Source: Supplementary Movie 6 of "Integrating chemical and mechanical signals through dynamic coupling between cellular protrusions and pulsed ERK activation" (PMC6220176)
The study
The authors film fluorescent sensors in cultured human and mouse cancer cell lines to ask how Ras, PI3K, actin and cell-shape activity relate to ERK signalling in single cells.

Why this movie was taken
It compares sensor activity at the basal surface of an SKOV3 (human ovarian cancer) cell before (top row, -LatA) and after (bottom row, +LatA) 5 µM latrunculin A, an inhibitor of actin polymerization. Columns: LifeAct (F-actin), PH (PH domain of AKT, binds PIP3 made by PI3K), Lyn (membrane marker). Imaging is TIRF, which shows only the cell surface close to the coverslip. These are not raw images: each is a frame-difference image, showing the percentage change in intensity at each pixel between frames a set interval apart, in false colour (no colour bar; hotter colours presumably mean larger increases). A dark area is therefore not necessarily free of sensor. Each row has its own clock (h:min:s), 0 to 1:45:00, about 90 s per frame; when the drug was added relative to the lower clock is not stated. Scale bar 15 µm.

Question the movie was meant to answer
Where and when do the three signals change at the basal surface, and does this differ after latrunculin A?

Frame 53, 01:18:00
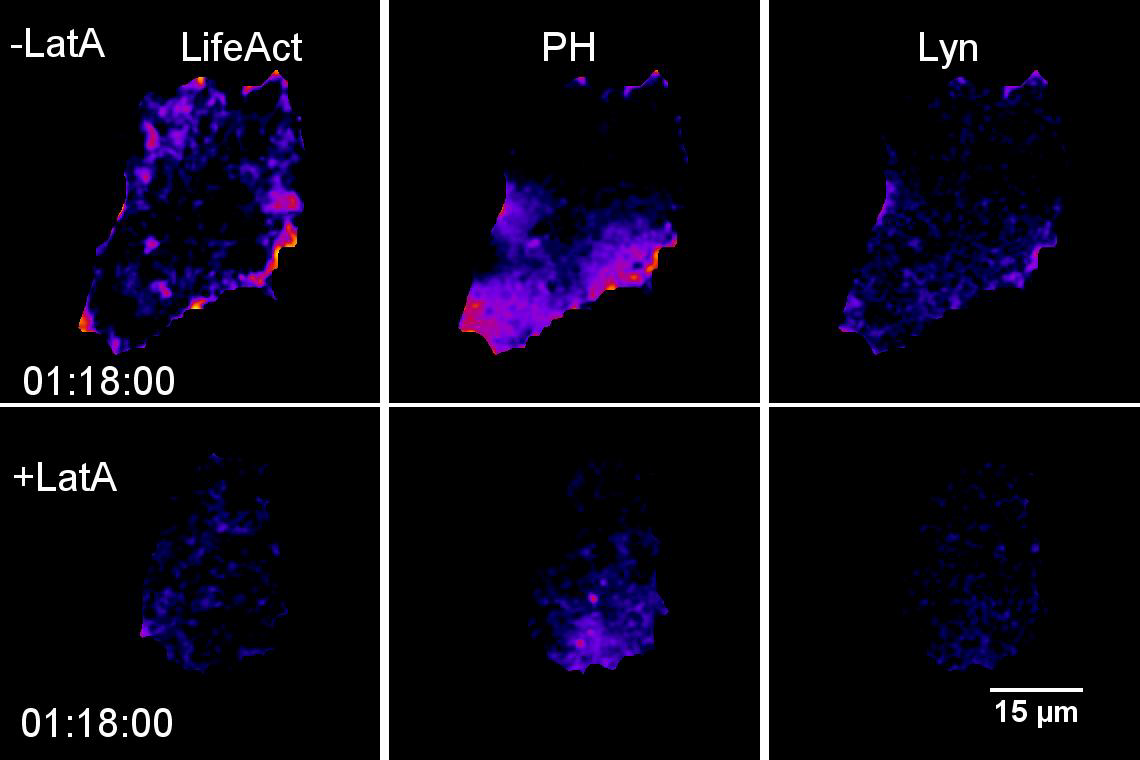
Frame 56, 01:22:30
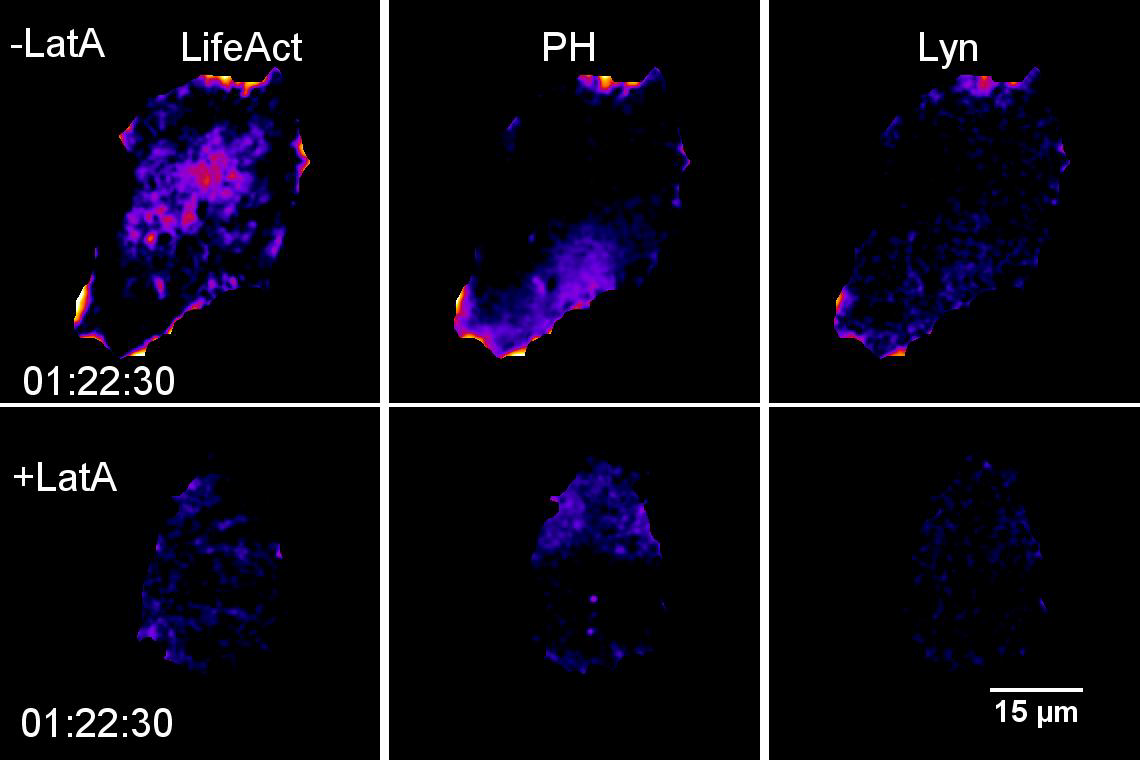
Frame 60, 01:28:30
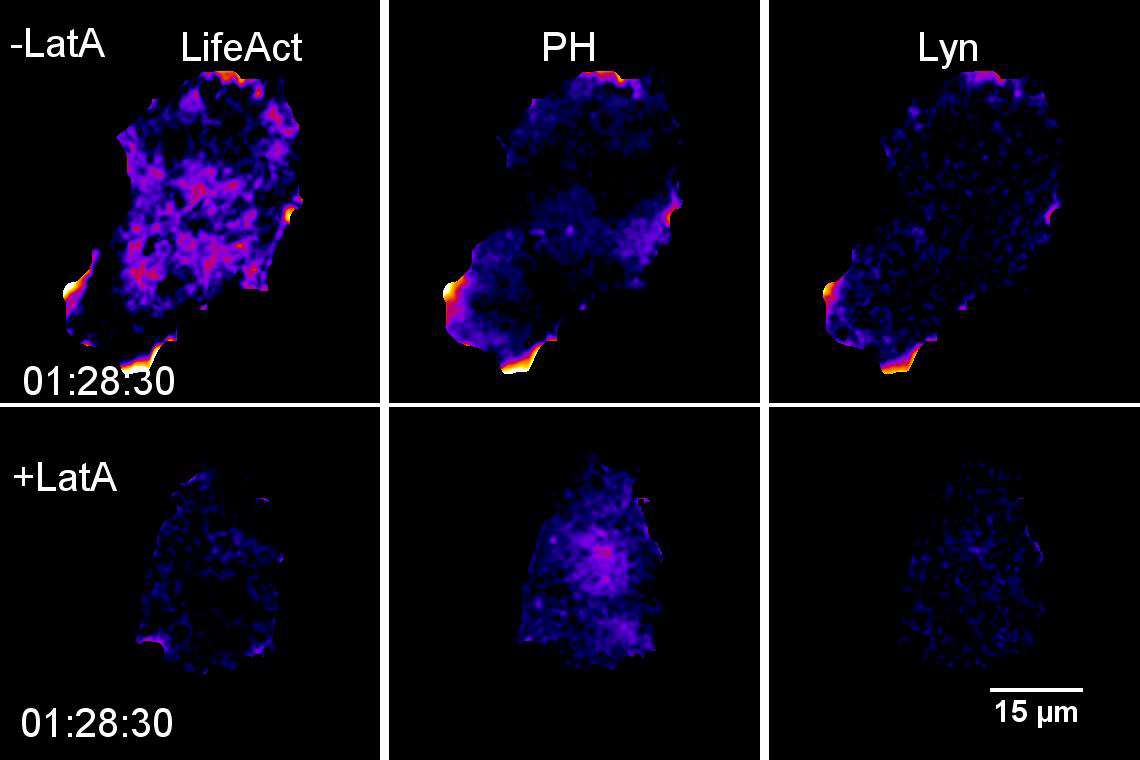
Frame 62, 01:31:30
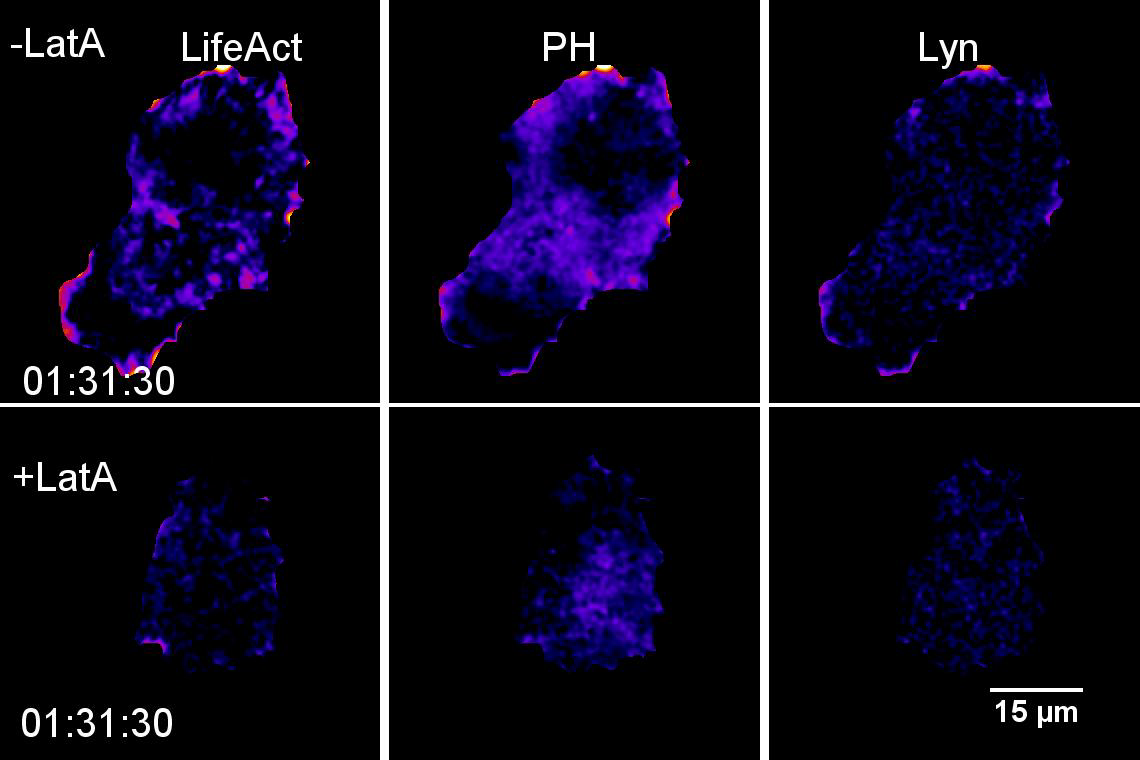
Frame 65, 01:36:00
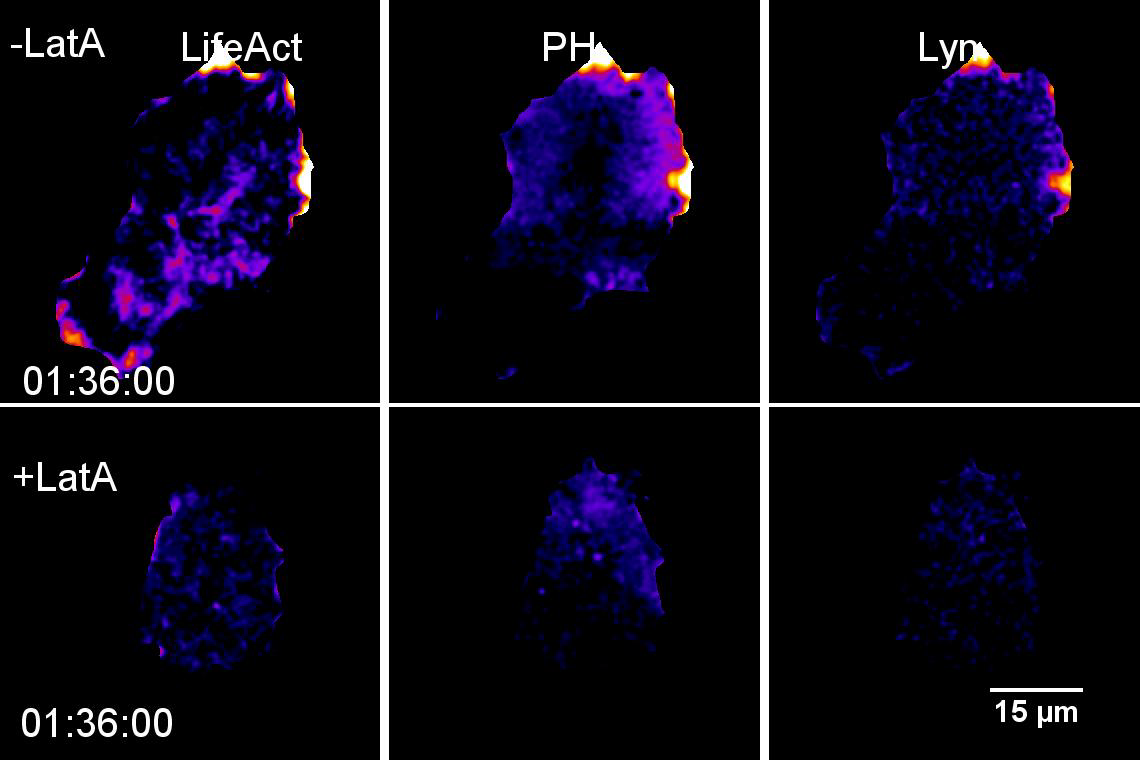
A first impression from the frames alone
A tail PI3K surge seems to open into a hollow ring, with its outer arc at the protruding margin and its inner arc becoming the mid-body wave. Seen: the tail interior has strong PH gain at 81 min and then goes dark, while gain persists along the tail margin (84-90 min). By 88.5 min a faint arc also closes the ring on the waist side, and by 90-91.5 min this side is a bright mid-body band while the tail interior stays dark. The notes treat the mid-body surge as a new firing after recovery. Inference: one expanding annulus could do both jobs. Its outward part would reach the edge and accompany protrusion, and its inward part would cross the body. One wave would then link end extension with the next interior surge. A separate right-flank zone (from 85.5 min) also contributes, so the ring is probably not the only source.

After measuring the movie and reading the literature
Two PI3K fronts may meet mid-cell
In one event in one ovarian cancer cell, a band of PI3K activity across the middle rose first near the tail rim and the opposite flank and last in between, which fits two meeting fronts better than a single ring opening from the earlier strong tail surge.

This rests on 1 event in 1 cell; cause and mechanism are untested, and no other cell could be examined for it.

The first reader saw PI3K gain fill the tail of an untreated SKOV3 cell, hollow out to its margin, and reappear as a mid-body band, and proposed one expanding annulus. The pictures are as described, but Movie 6 shows gains only. Supplementary Movie 3 gives the same cell's Lyn-normalised levels. It overlays Movie 6, and a rebuilt frame difference matches it with mean r=0.74, although only 0.33-0.67 in the disputed f57-61. Frames below are Movie 3's.

The strong tail surge is unlikely to be the source. The left waist rises at f54-55 and the tail at f56-58. Margin and core of the tail rise together, so no outward arc is resolved at 90 s. Later the outer tail rises again at f61-64 while the deepest shell does not clearly follow, so a weak rim is present. Part of the bright edge in Movie 6 is extension: Lyn gains there too.

Waist and centre then lose PH at f61-63. The next rise is earliest at the tail rim (f63) and right flank (f64) and latest in the waist (f66-67). Steps from the tail give about 3 um/min under three smoothings, but the rise at 6-9 um is near zero. Flank bands are noisier. Nearest-source distance fits onset better than the tail alone (R2 0.36 against 0.18; 0.44 against 0.20), and 1.0% of 780 random rim pairs do as well. The pair was chosen after viewing, so this is descriptive. Loose tail-first ordering appears in 9 of 68 overlapping windows, in about four clusters, though only this event steps gradually. Whole-record tail-to-waist correlation is weak.

The reader's refutation, flank alone without a tail connection, is not met, but neither is a single ring. I favour two fronts entering a recovering waist, about 55%; independent firing with graded recovery, about 30%, stays open.

The paper reports the flashes and plots two spots of this cell (Supplementary Fig. 3) without geometry. The nearest work, PMC6413885, already shows basal PIP3 waves with refractory zones that reach the edge or annihilate on meeting, and PMC3199247 shows perimeter toroids. What is left as new is one local ordering in one SKOV3 cell, of modest interest. Raw, faster imaging of many cells with local PI3K inhibition at rim or flank would decide it.

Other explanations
A. One annulus from the strong tail surge (first reader). For: bright rim around dark core in the display; ordered rise from rim to waist; the ring in levels at f64 (3.42, 3.38, 3.03, 2.76 from margin inward). Against: core and margin rise together; the waist falls at f61-63; the inward sequence starts about six frames after the surge; flank also leads. A fast outward arc under 90 s cannot be excluded. About 10%.
B. Independent firing of rim, flank and waist, the order being a gradient of recovery times. For: near-zero rise at 6-9 um, weak lag correlation, near-simultaneous ordering in other windows. Against: graded f63-67 steps; nearest-source fit in the top 1% of random rim pairs (post hoc). About 30%.
C. Mainly display artefact: losses shown black, edge advance, blending of eight frames. For: Lyn gain at tail edge, tail area 116 to 200 um2 over f56-66. Against: Lyn-normalised levels keep the rim rise and waist wave, though these too come from colour inversion of a compressed video. About 5%.

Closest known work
Nearest: PMC6413885 (opened, passages). Same: basal PIP3 waves with trailing refractory zones that expand to the cell edge or annihilate on meeting. Differs: electro-fused Dictyostelium, many waves, established propagation.
PMC3199247 (opened, passages): Dictyostelium waves reach the perimeter, leave a toroid and then slowly expand the attached surface. Same: margin ring and edge expansion.
PMC4289068 (opened, passages): colliding fibroblast dorsal ruffles annihilate and stall near edges; dorsal actin rather than basal PIP3.
PMC11079865 (opened, passages), PMC12380181 (opened, passages): model and review.
PMC6220176 (source, opened): flashes in this cell, no geometry.
Left as new: only the local order tail rim, flank, then waist in one SKOV3 cell.

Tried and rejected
First outline script failed and was rerun. Single-source fits were worse than nearest-source. A repeated tail-to-waist relay was not established: weak lag correlation; an earlier tail rise at f25 was followed by the waist but almost simultaneously, which corrects my first draft's statement that other tail rises were not followed. Tail bands missing in a check (start outside the mask) were redone in a check. Random-pair and all-window controls were run in a check. +LatA frames were only viewed: dark-centred gain appears there too (f9, f27-29), so such patterns are not specific to an extending tail; not quantified.

